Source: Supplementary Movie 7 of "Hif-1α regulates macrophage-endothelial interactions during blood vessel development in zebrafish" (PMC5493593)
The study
The authors made zebrafish lacking both hif-1α genes (hif-1aa and hif-1ab) and studied macrophages and endothelial cells in the embryonic trunk, in normal oxygen and under low-oxygen or low-oxygen-mimicking conditions.

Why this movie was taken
It is the wild-type case, for comparison with hif-1α mutants. A living, anaesthetised Tg(kdrl:EGFP);Tg(mpeg:mCherry) embryo was treated from 48 hours post fertilization (hpf) with DMOG, a hydroxylase inhibitor that stabilises Hifα proteins and so mimics hypoxia. Endothelial cells (blood vessels) are green; macrophages are red. Single panel, lateral view; each frame is a maximum intensity projection of a confocal stack. Filming starts at 54 hpf. The methods give one stack every 30 min for at most about 16 h; the exact length of this movie is not stated, and the file may repeat or hold frames. No clock or scale bar is visible in the first and last frames. Arrowheads are added by the authors: yellow for a vessel site, white for macrophages.

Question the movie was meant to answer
How do the trunk vessels and the macrophages behave over time in a DMOG-treated wild-type embryo, and do the two come into contact?

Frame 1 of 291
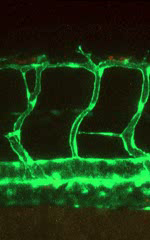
The trunk vasculature of this wild-type embryo is already a connected circuit: the dorsal aorta and, beneath it, the posterior cardinal vein run along the body, intersegmental vessels (ISVs) climb between the somites, and the dorsal longitudinal anastomotic vessel joins their tops. The kdrl:EGFP-labelled walls are paired around dark lumens in most ISVs, so these are tubes rather than solid sprouts. At the edges, fine branches crossing the aorta toward the vein suggest that some ISVs drain there.

Normally, oxygen-dependent hydroxylases mark Hifα for destruction. DMOG blocks them, so after 6 h of treatment Hifα is presumably stabilised, and in other systems this raises pro-angiogenic signals such as Vegf. The film asks whether vessels then keep sprouting, and whether macrophages, which can help endothelial tips fuse elsewhere, touch them.

Endothelium is still sprouting: one ISV sends a thin process across the somite almost to its neighbour, its base drawn into a cone and its shaft showing no clear lumen. Whether the tip has fused cannot be judged. A forked sprout rises from the dorsal vessel, and another ISV bears a short spur. DMOG may drive these, but one frame without an untreated control cannot show it. mpeg:mCherry is faint, limited mainly to patches along the dorsal vessel, possibly macrophages or autofluorescence; none clearly touches the cross-somite sprout.

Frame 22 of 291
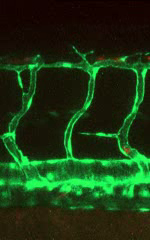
The endothelium is remodelling in both directions, withdrawing some links while extending others. The cross-somite sprout has lost ground: its tip, which almost reached the neighbouring ISV, now stops short of it, so any contact there was not a stable fusion. Its thick middle, probably the cell body and nucleus, persists, so the cell may simply be probing again.

The small loop below the dorsal vessel looks like pruning. Its side branch first thins at the lower junction, then appears to end just above it, with the endothelial cell still held at the dorsal end, although a faint thread may still join the two. Elsewhere, cells pull out of low-flow segments this way, but flow is not measured here. Dorsally, the forked sprout lengthens its second arm and a neighbouring sprout reaches along the dorsal vessel.

A rounded mpeg:mCherry cell, probably a macrophage, has appeared at the base of the ISV that bears the cross-somite sprout, below the sprout's root. The projection cannot tell whether it lies inside the lumen or against the wall. The sprout had already withdrawn before it appeared there.

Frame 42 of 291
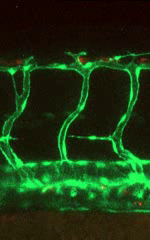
The endothelium swings back toward extension. The cross-somite sprout regrows with a finely forked, filopodium-like tip, and its compact cell body sits slightly further from the root. The tip ends almost at the neighbouring ISV, but fusion is not resolved. The ISV on the far side of that neighbour puts out a short spur at a similar level, perhaps along the horizontal myoseptum, the sheet between dorsal and ventral muscle.

A thin thread spans the small dorsal loop, so its branch either never fully detached or has reattached. The cell body has moved up to the dorsal vessel, which still fits pruning by cell migration.

The macrophage at the ISV base left before the next image; blood flow or crawling could explain that, and the sprout regrew without visible macrophage contact. Dorsally, an mpeg:mCherry body creeps along the dorsal vessel, as a macrophage would. It comes up beside the base of the forked sprout in the same imaging step in which that sprout's longer arm shortens and flattens, then overlaps the base. This is the closest apparent contact so far, but projection can mimic touching, and whether approach or shortening came first is unresolved.

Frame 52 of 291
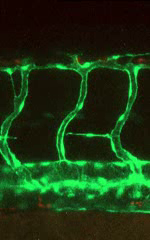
The cross-somite endothelial sprout holds and consolidates its reach. Its patchy distal shaft becomes a more continuous process, its cell body stretches and flattens along it, and its slightly bent tip comes a little closer to the neighbouring ISV. Membrane and cytoplasm are probably filling in behind the probing tip, but neither fusion nor a lumen is visible, and no macrophage is beside it.

Dorsally, the forked sprout dims to a blurred base with only a haze where its arms were. The dorsal mpeg:mCherry bodies fade at the same step while the ISVs stay sharp, so the arms may have moved out of the imaged depth, and true retraction cannot be claimed. The mpeg:mCherry cell at its base changes from rounded to a thin curve along it, as a macrophage flattening against endothelium would, although a change of depth could also trim its outline. Staying for two successive images makes real contact more plausible; whether that contact affects the sprout is unknown.

Ventrally, macrophage signal leaves the vein's dense endothelium and a branched patch appears beneath it, consistent with patrolling, though the gap between images is too long to link them. The thread in the dorsal loop persists, so pruning remains incomplete.

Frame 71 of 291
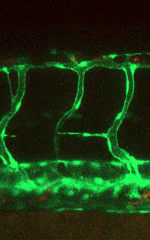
The lower half of the ISV that the cross-somite sprout was approaching abruptly fails. Within a single imaging step, about 30 min, its bright, double-walled tube loses about three quarters of its kdrl:EGFP and shrinks to faint outlines that narrow to a thread near the aorta. Its dorsal half and the lower wall of the sprout's parent ISV keep their brightness, so a focus shift alone is an unlikely cause. A round dark patch also appears in the aortic endothelium just below the failing base, so the disturbance may reach the aortic wall. Collapse, rupture or quick retraction would all fit. In younger trunks, ISVs losing their aortic link during arterial–venous remodelling also show thin membrane connections, lumen collapse and reconnection (PMC6737902). Blood leakage and cell death are not visible here.

The cross-somite sprout extends slightly, and its tip now overlaps the failing wall, though its shaft is thinner and patchier. Whether it arrived before or after the failure is unresolved, and overlap does not prove fusion.

No macrophage is visible at the damaged segment, so none is seen triggering the failure. More mpeg:mCherry signal appears below the vein, perhaps from macrophages moving through, but not yet toward the damage. Dorsally, some still overlaps the base of the blurred forked sprout.

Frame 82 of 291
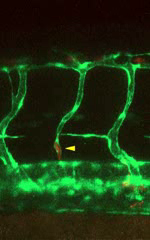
A macrophage has moved into the failing stretch of the ISV, between its surviving dorsal part and the aorta. The vessel dimmed before any macrophage was visible there, so the cell probably responded to damage or dying endothelium. It arrives within one imaging step, stretched along the vessel, then shortens into a spindle whose upper part is edged by kdrl:EGFP and whose lower end nearly reaches the aorta. It could be bridging the gap, as macrophages do at ruptured zebrafish brain vessels, or clearing debris. Projection cannot tell whether it is inside the lumen or wrapped outside.

The ISV wall brightens again below sprout level, so part of the dimming was reversible, as a collapsed but surviving wall would allow. The vessel then tapers onto the macrophage, but no endothelial tube reaches the aorta.

The cross-somite sprout's cell body flattens along a more even shaft, without resolved fusion. On the failing vessel's other side, the spur from the next ISV lengthens toward it. Neither has a visible macrophage beside it.

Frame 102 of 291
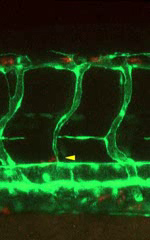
The broken ISV is repaired: its endothelium grows back down to the aorta while the macrophage gives up the gap. First, the wall advances through the space the macrophage had filled, ending in a bright, blunt tip just above the aorta. The macrophage, now lower and less compact, sits around that tip with an arm beside it. By the next image, a narrow vessel with paired walls along most of its length reaches the aorta, with about half the kdrl:EGFP signal it had before failing, and the macrophage lies beside the junction along the aortic roof.

The trunk is sharper from the first step, and the dorsal forked sprout's long arm is clear again, so its blurring was at least partly depth. Some apparent regrowth of the ISV could be focus too, but the later advance to the aorta occurs at similar sharpness. This order fits a macrophage that held the gap or guided the tip, then withdrew. Clearing debris while endothelium regrew independently, or a collapsed ISV reconnecting during remodelling, would look much the same. A restored lumen or flow at the junction is not shown.

The cross-somite sprout persists, its tip still touching or nearly touching the repaired wall without resolved fusion.

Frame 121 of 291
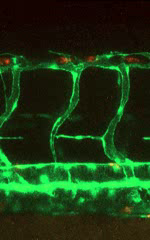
The repaired ISV now holds its connection to the aorta without a visible macrophage at the junction, so the link does not need continued macrophage contact, at least over this one imaging step. Its paired walls persist below sprout level, then converge to a thin thread at the aortic roof. The endothelium there is therefore continuous in projection but probably still narrow or collapsed, and an open lumen or flow is not shown. A short kdrl:EGFP strand just inside the aorta may be the foot of the new connection.

The macrophage has left the junction. An mpeg:mCherry patch now overlaps the aortic roof near the next ISV, on the side where the macrophage had been lying, and another appears at the base of the ISV that bears the sprout. Either could be the same cell crawling away along the aorta, but the sampling is too coarse to tell.

The cross-somite sprout's cell body becomes more compact and its tip forms a small hook beside the repaired wall. That looks more like probing than completed fusion.

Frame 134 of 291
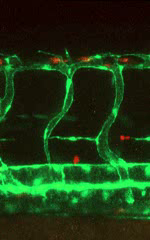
The cross-somite sprout moves from probing toward a possible connection. Its hooked tip straightens onto the repaired ISV first and then stays there as a thin process, so the contact is firmer than the hook suggested, though fusion is still unproven. In that ISV, the bright cell body above the contact shifts down to its level, probably an endothelial cell migrating within the wall.

The repair also persists below, but the ISV's dorsal end then narrows sharply. Its upper cell body slides away from the dorsal vessel and the walls converge above it, which could pinch the lumen. A new spike sprouts dorsally at the same step.

An mpeg:mCherry patch overlapping the aorta appears closer to the repaired ISV, then a rounded macrophage sits just above the aortic roof. One cell crawling back, perhaps leaving the vessel, would fit, but so would two cells. Another, elongated macrophage appears near the tip of a second lateral process, the neighbouring spur, which reaches toward the sprout's parent ISV from its far side; it does not touch it. Neither touches the cross-somite sprout, so its firmer contact needs no visible macrophage beside it.

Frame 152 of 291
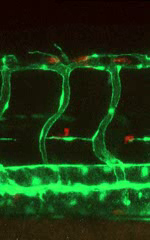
Macrophages now engage the cross-somite endothelium directly, after its tip had already reached the repaired ISV. First, an mpeg:mCherry cell stretches along the sprout's shaft near its root, while the macrophage above the aorta elongates toward the sprout. By the next image both positions are empty, and a macrophage sits on the sprout's cell body with a thin arm along the shaft toward the contact. Another overlaps the neighbouring spur's tip, which had briefly forked. Which cell went where is unresolved. Such brief, shifting contacts suggest sampling or guidance of endothelium, and could stabilise the link, but they did not initiate it; fusion and a lumen remain unproven.

The repaired ISV widens: its walls separate at the dorsal end as the upper cell body flattens and slides down, so the pinch was transient, and the paired walls now run nearly to the aorta. That suggests lumen re-expansion, though flow is not shown. Meanwhile, the strand crossing the aorta near its base fades, perhaps a venous link regressing, while both dorsal sprouts lengthen.

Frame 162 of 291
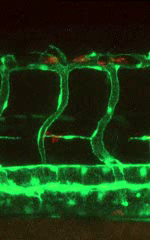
A macrophage has moved along the cross-somite sprout to the point where it meets the repaired ISV. Over one imaging step, mpeg:mCherry leaves the sprout's cell body and reappears as two small, probably joined lobes, one against the ISV wall and one hanging below the distal shaft. This is most simply the same cell crawling along endothelium. In other vessels, macrophages at such meeting points can help two endothelial cells join, so this one could be reinforcing the link. It could equally be surveying it, because the tip had already reached the wall. The sprout's shaft stays continuous and looks more even near its root, but fusion and a lumen remain unproven.

The neighbouring spur's tip has lost its macrophage, with only a trace of mpeg:mCherry back at its cell body, yet the tip persists as a fine hook, so it does not immediately need that contact. The spur on the other side of the repaired ISV extends slightly toward it without a visible macrophage. Dorsally, one sprout's long arm fades while the other bends over, showing continued probing.

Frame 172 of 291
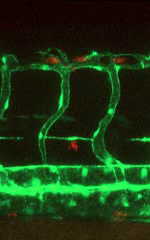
The cross-somite sprout keeps its contact with the repaired ISV after the macrophage leaves, so the link does not need continued macrophage contact over this one imaging step. mpeg:mCherry disappears from the meeting point, and a compact, lobed macrophage now lies just beneath the sprout's cell body. This is probably the same cell crawling back, though a second cell is possible. Its reversal fits patrolling or brief sampling better than a lasting bridge, but it could have reinforced the junction before leaving.

The endothelium on both sides rearranges. The sprout's cell body shifts slightly toward its root, leaving a thin, continuous distal shaft, while in the repaired ISV the elongated bright wall condenses into a compact spot at the contact. That spot is probably an endothelial cell body gathering there, or accumulating junctional membrane. The link looks more stable, yet fusion and a lumen remain unproven.

The process on the repaired ISV's other side reaches slightly closer, without a visible macrophage. Dorsally, the bent sprout folds further over.

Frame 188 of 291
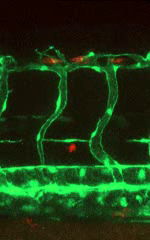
The endothelial link across the somite holds as the macrophage beneath it pulls in its lobes and rounds up. The mpeg:mCherry cell now lies as one compact body, separated from the sprout by a narrow gap where it had almost touched. It has probably paused between bouts of crawling, since it neither leaves the area nor returns to the contact point. The sprout's shaft stays continuous and its cell body flattens slightly, so the link has persisted for another imaging step without macrophage contact. The shaft thins where it meets its parent ISV, and no lumen shows.

In the repaired ISV, the compact cell body at the contact stretches upward again, so its gathering there was not a settled junction. The beaded strand crossing the aorta near that ISV's base is now lost, consistent with regression, although a focus change could contribute.

Dorsally, the folded sprout re-erects into angular, bead-tipped arms, still exploring rather than connected. Below the vein, another macrophage takes on a star shape at a new site, consistent with patrolling.

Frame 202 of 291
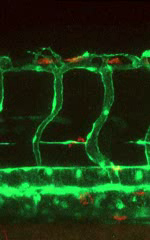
The macrophage re-engages the cross-somite endothelium, so its rounding up was a pause rather than an end to contact. First, its body lengthens beneath the sprout while mpeg:mCherry appears along the upper side of the shaft, probably an arm reaching around it. By the next image the compact body is gone, and looped lobes lie at the sprout's root against its parent ISV, with a small remnant below the shaft. This is most simply one cell crawling along the sprout, now to the opposite end from its earlier visit. The thin root looks brighter and more continuous, so the macrophage could be reinforcing it, but the link was already holding and no lumen shows.

The neighbouring spur extends a fine tip and then partly loses it, without a visible macrophage there. Another mpeg:mCherry patch appears where the parent ISV crosses the aortic roof, and more appear around the vein, one ring-shaped, suggesting continued patrolling. The repaired ISV keeps its paired walls down to the aorta.

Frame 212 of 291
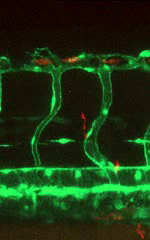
The cross-somite link comes apart within one imaging step, leaving its endothelial cell as a spindle that tapers to nothing visible short of either ISV. The cell body thickens and shifts away from its parent ISV, as if attachment there gave way and the cell contracted. A faint stub on the repaired ISV, slightly out of line with the spindle, suggests that the other end thinned or tore and left endothelium behind. Both ISVs stay sharp, so focus alone is unlikely, though very fine threads could be missed. The earlier impression that the link was stabilising, with a reinforced root, was too optimistic.

The macrophage has left the sprout's root and is now probably the thin mpeg:mCherry cell reaching dorsally from the parent ISV's wall. Its contact immediately before the break makes a role in separation possible, but the endothelium may have been withdrawing anyway. Another macrophage, at the parent ISV's base, raises a short arm above the aortic roof.

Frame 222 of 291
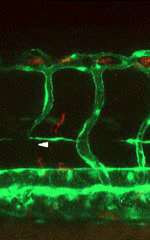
The repaired ISV fails again along the same stretch, and the cross-somite endothelium reconnects in the same imaging step. The ISV's paired walls fall almost to background between sprout level and the aorta, while the dorsal half tapers to a faint thread. Its upper wall and its neighbours stay bright and sharp, so a focus shift alone is unlikely. The earlier repair was therefore not durable. Rupture or collapse fits this speed better than slow pruning, and a lumen that collapses again during remodelling of the aortic link is also possible.

The sprout's spindle stretches into a continuous process from its parent ISV to the tapered end, so the previous break was reversible, or fine threads were missed. It may be anchoring to the surviving endothelium, but fusion is unresolved.

The macrophage beside the parent ISV leaves its wall and branches above the sprout, and two mpeg:mCherry patches appear on the aortic roof, one close to the lost base. This suggests renewed recruitment toward damage, but nothing yet spans the gap, and whether they arrived before or after the failure is unknown. The macrophage at the parent ISV's base is gone, perhaps one of these.

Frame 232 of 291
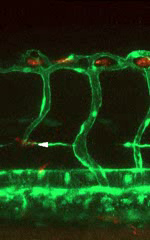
A macrophage now sits where the broken ISV meets the cross-somite sprout. One imaging step brings an elongated, irregular mpeg:mCherry cell across the meeting point, with one end along the sprout's distal shaft and the other reaching past the ISV. The branched macrophage above the sprout is gone, so this is most simply the same cell, though one of the two on the aortic roof has also left. In other vessels, macrophages can hold two endothelial ends together, and this position fits that role. However, the ends were already meeting, and debris clearance or sampling remains possible.

The ISV's faint, tapering end has widened into paired walls that now reach sprout level, suggesting that its surviving endothelium is re-expanding. Fusion with the sprout and flow remain unproven. Below, the gap to the aorta stays empty: the other macrophage remains at the aortic roof near the lost base, but none spans the gap as during the first repair.

The neighbouring spur draws in its fine tip toward a blunt end without a visible macrophage, so lateral processes are being withdrawn as well as held.

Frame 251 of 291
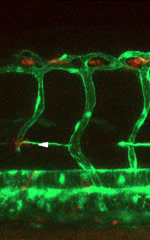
The broken ISV begins to regrow toward the aorta, with a macrophage wrapped around its advancing end. In one imaging step the endothelium extends from sprout level to a short, blunt kdrl:EGFP tip about a third of the way down. The mpeg:mCherry cell shifts from lying across the meeting point to clasping this tip, with an arm still along the sprout's distal shaft. This repeats the arrangement seen in the first repair, strengthening the case that macrophages accompany or guide regrowth, though debris clearance remains possible. Most of the gap to the aorta is still empty.

The sprout's distal shaft now runs brightly and continuously into the ISV end, so the two may be joining, but a fused junction and lumen remain unproven.

The macrophage at the aortic roof leaves the lost base, and a thin mpeg:mCherry streak spans the aorta toward the vein there, probably the same cell stretched out while crawling. Fainter signal appears where the parent ISV crosses the aorta, so other macrophages still seem to be patrolling.

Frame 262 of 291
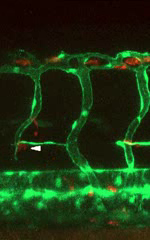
The broken ISV takes another step toward the aorta, and its growing tip now leads the macrophage. The ISV's end first draws back slightly and becomes hard to trace while the mpeg:mCherry cell shifts to the sprout side. One imaging step later, a narrow endothelial process extends well below the sprout, leaving about a third of the lost stretch open above the aorta. The macrophage stays in the angle between sprout and ISV, so it could be supporting the meeting point, but it is not visibly leading this advance. That weakens the earlier idea of guidance at the leading end.

The sprout's shaft brightens up to the ISV wall, which suggests firmer attachment; fusion and a lumen remain unproven.

A second macrophage appears along the ISV's wall above the break, then thins into a trailing thread. Two others, one reaching up from the aortic roof and one rounded at the parent ISV's base, appear briefly and leave without bridging the gap. New mpeg:mCherry signal overlaps the neighbouring spur where it crosses its ISV, consistent with continued sampling of the endothelium.

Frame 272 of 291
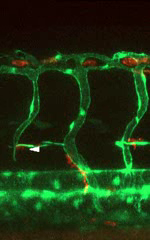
Regrowth of the broken ISV pauses, but its new end consolidates: the narrow process becomes a more continuous, blunt tip without moving closer to the aorta. Endothelium may be filling in behind the front before another advance. The remaining gap holds no visible macrophage.

One imaging step flattens the macrophage from the angle between ISV and sprout into a thin streak along the sprout's distal shaft, as in crawling or surveying rather than holding the ends together. The shaft still meets the ISV but now looks kinked and possibly split mid-span, so the firmer attachment noted earlier may not mean the whole link is stable. Fusion and a lumen remain unproven.

The trailing macrophage above the break is gone. Another stretches as a long, beaded cell along the parent ISV's lower wall and across the aorta, perhaps the one previously near the vein crawling upward. mpeg:mCherry also spreads into a branched patch along the neighbouring spur. Macrophage contact is therefore widespread, including on intact vessels, which fits patrolling as well as repair.

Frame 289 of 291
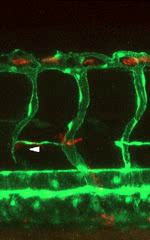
The cross-somite link tightens as macrophages redistribute along it, but the broken ISV stays open to the end. One imaging step turns the kinked, split-looking shaft into a single, smoother process running from the parent ISV to the broken one. The earlier split was therefore not a lasting break, although sharper aortic walls suggest that a focus shift contributes. Fusion and a lumen remain unproven. The broken ISV's blunt end becomes a finer, slightly bent tip, as in probing, but hardly advances toward the aorta, and no macrophage bridges the gap.

A branched macrophage now straddles the parent ISV at the sprout's root, probably the one previously stretched along its lower wall, while a fainter mpeg:mCherry trail still crosses the aorta. The streak along the distal shaft fades to a remnant. The neighbouring spur loses its macrophage and is now a blunt stub, having withdrawn about two thirds of its length over the last 4 h, so macrophage visits did not maintain it.

Macrophages thus repeatedly contact both remodelling and intact endothelium in this DMOG-treated embryo, but whether they drive repair or mainly survey vessels remains unresolved.

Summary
In this DMOG-treated embryo, the trunk endothelium stays plastic, and mobile macrophages repeatedly touch it. The file holds 29 distinct images, each shown for about ten frames; at 30-minute intervals they span 14 h from 54 hpf. At first (frame 1), ISVs are lumenised and one sends a sprout across a somite. At about 3 h (frame 71), the lower half of the neighbouring ISV loses about three quarters of its kdrl:EGFP in one step. A macrophage enters the gap by 3.5 h and still fills it at 4 h (frame 82), endothelium reaches the aorta by 5 h (frame 102), and the macrophage moves away. The sprout meets the repaired ISV by 6–6.5 h (frame 134), before macrophages crawl along it at 7.5–8 h (frames 152–162). This link breaks at 10.5 h (frame 212) and re-extends at 11 h (frame 222), when the same ISV stretch vanishes again. From 12 h (frame 251) the ISV partly regrows, beside a macrophage, but ends short of the aorta at 14 h (frame 289). DMOG presumably stabilised Hifα; the movie does not measure it.

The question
The movie answers this partly. It clearly shows vessels extending, withdrawing, failing and regrowing (frames 71, 102, 212, 222, 262). Macrophages overlap them closely and repeatedly: in the first gap (82), along the sprout (152, 162, 202) and around the regrowing end (251). Shape changes that follow the endothelium make real contact likely, although projections cannot prove it. Function is unresolved. Macrophages arrived after the first failure and after the sprout's initial contact, they also touched intact vessels, the second regrowth advanced with its tip ahead of the macrophage (262), and a visited neighbouring spur still withdrew (289). Fusion, lumen opening and flow are unproven. In the companion DMOG-treated hif-1α mutant movie, an ISV loses its aortic foot and retracts dorsally over hours without regrowing, with macrophages around the aorta but none seen at its end. That fits a Hif-1α-dependent repair role, but one embryo of each cannot establish it.

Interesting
First, the same ISV stretch fails twice (frames 71, 222), each time in one step while its upper wall and the sprout's parent ISV stay bright. It may be a weak junction, or an aortic link being lost: in younger trunks, ISVs leaving the aorta show lumen collapse and reconnection as part of arterial–venous remodelling (PMC6737902). Recurrence is fairly certain; the cause is not. Faster imaging with labelled red cells, a junction reporter and a death reporter would separate rupture, pruning and apoptosis.

Second, several ISVs send lateral processes at a similar dorsoventral level (frames 82, 162, 222, 289), probably that of the horizontal myoseptum, where parachordal lymphatic precursors gather at this age (PMC9042226). They could follow the same cues or be joined by such cells; no lymphatic marker tells. None is obvious in the companion untreated wild-type or DMOG-treated mutant movies. The alignment is clear; identity and cue are guesses. Add a lymphatic reporter, label motor axons, block Vegf or chemokine signalling, and compare treated and untreated siblings.

Third, mpeg:mCherry bodies near the dorsal vessel are not all fixed. In the first 4 h one creeps past the top of an ISV and the base of a dorsal sprout (frames 22–82). It then keeps nearly the same place for 10 h, edged by kdrl:EGFP loops (frames 162, 222, 289). Their sudden brightening near frame 92 coincides with a sharper trunk, so depth contributes. Macrophages that settle beside vessels would fit, but so might autofluorescent pigment cells. I am fairly sure of the creep and later arrest, but unsure of identity. Test with a second macrophage marker, reporter-negative siblings and macrophage depletion.

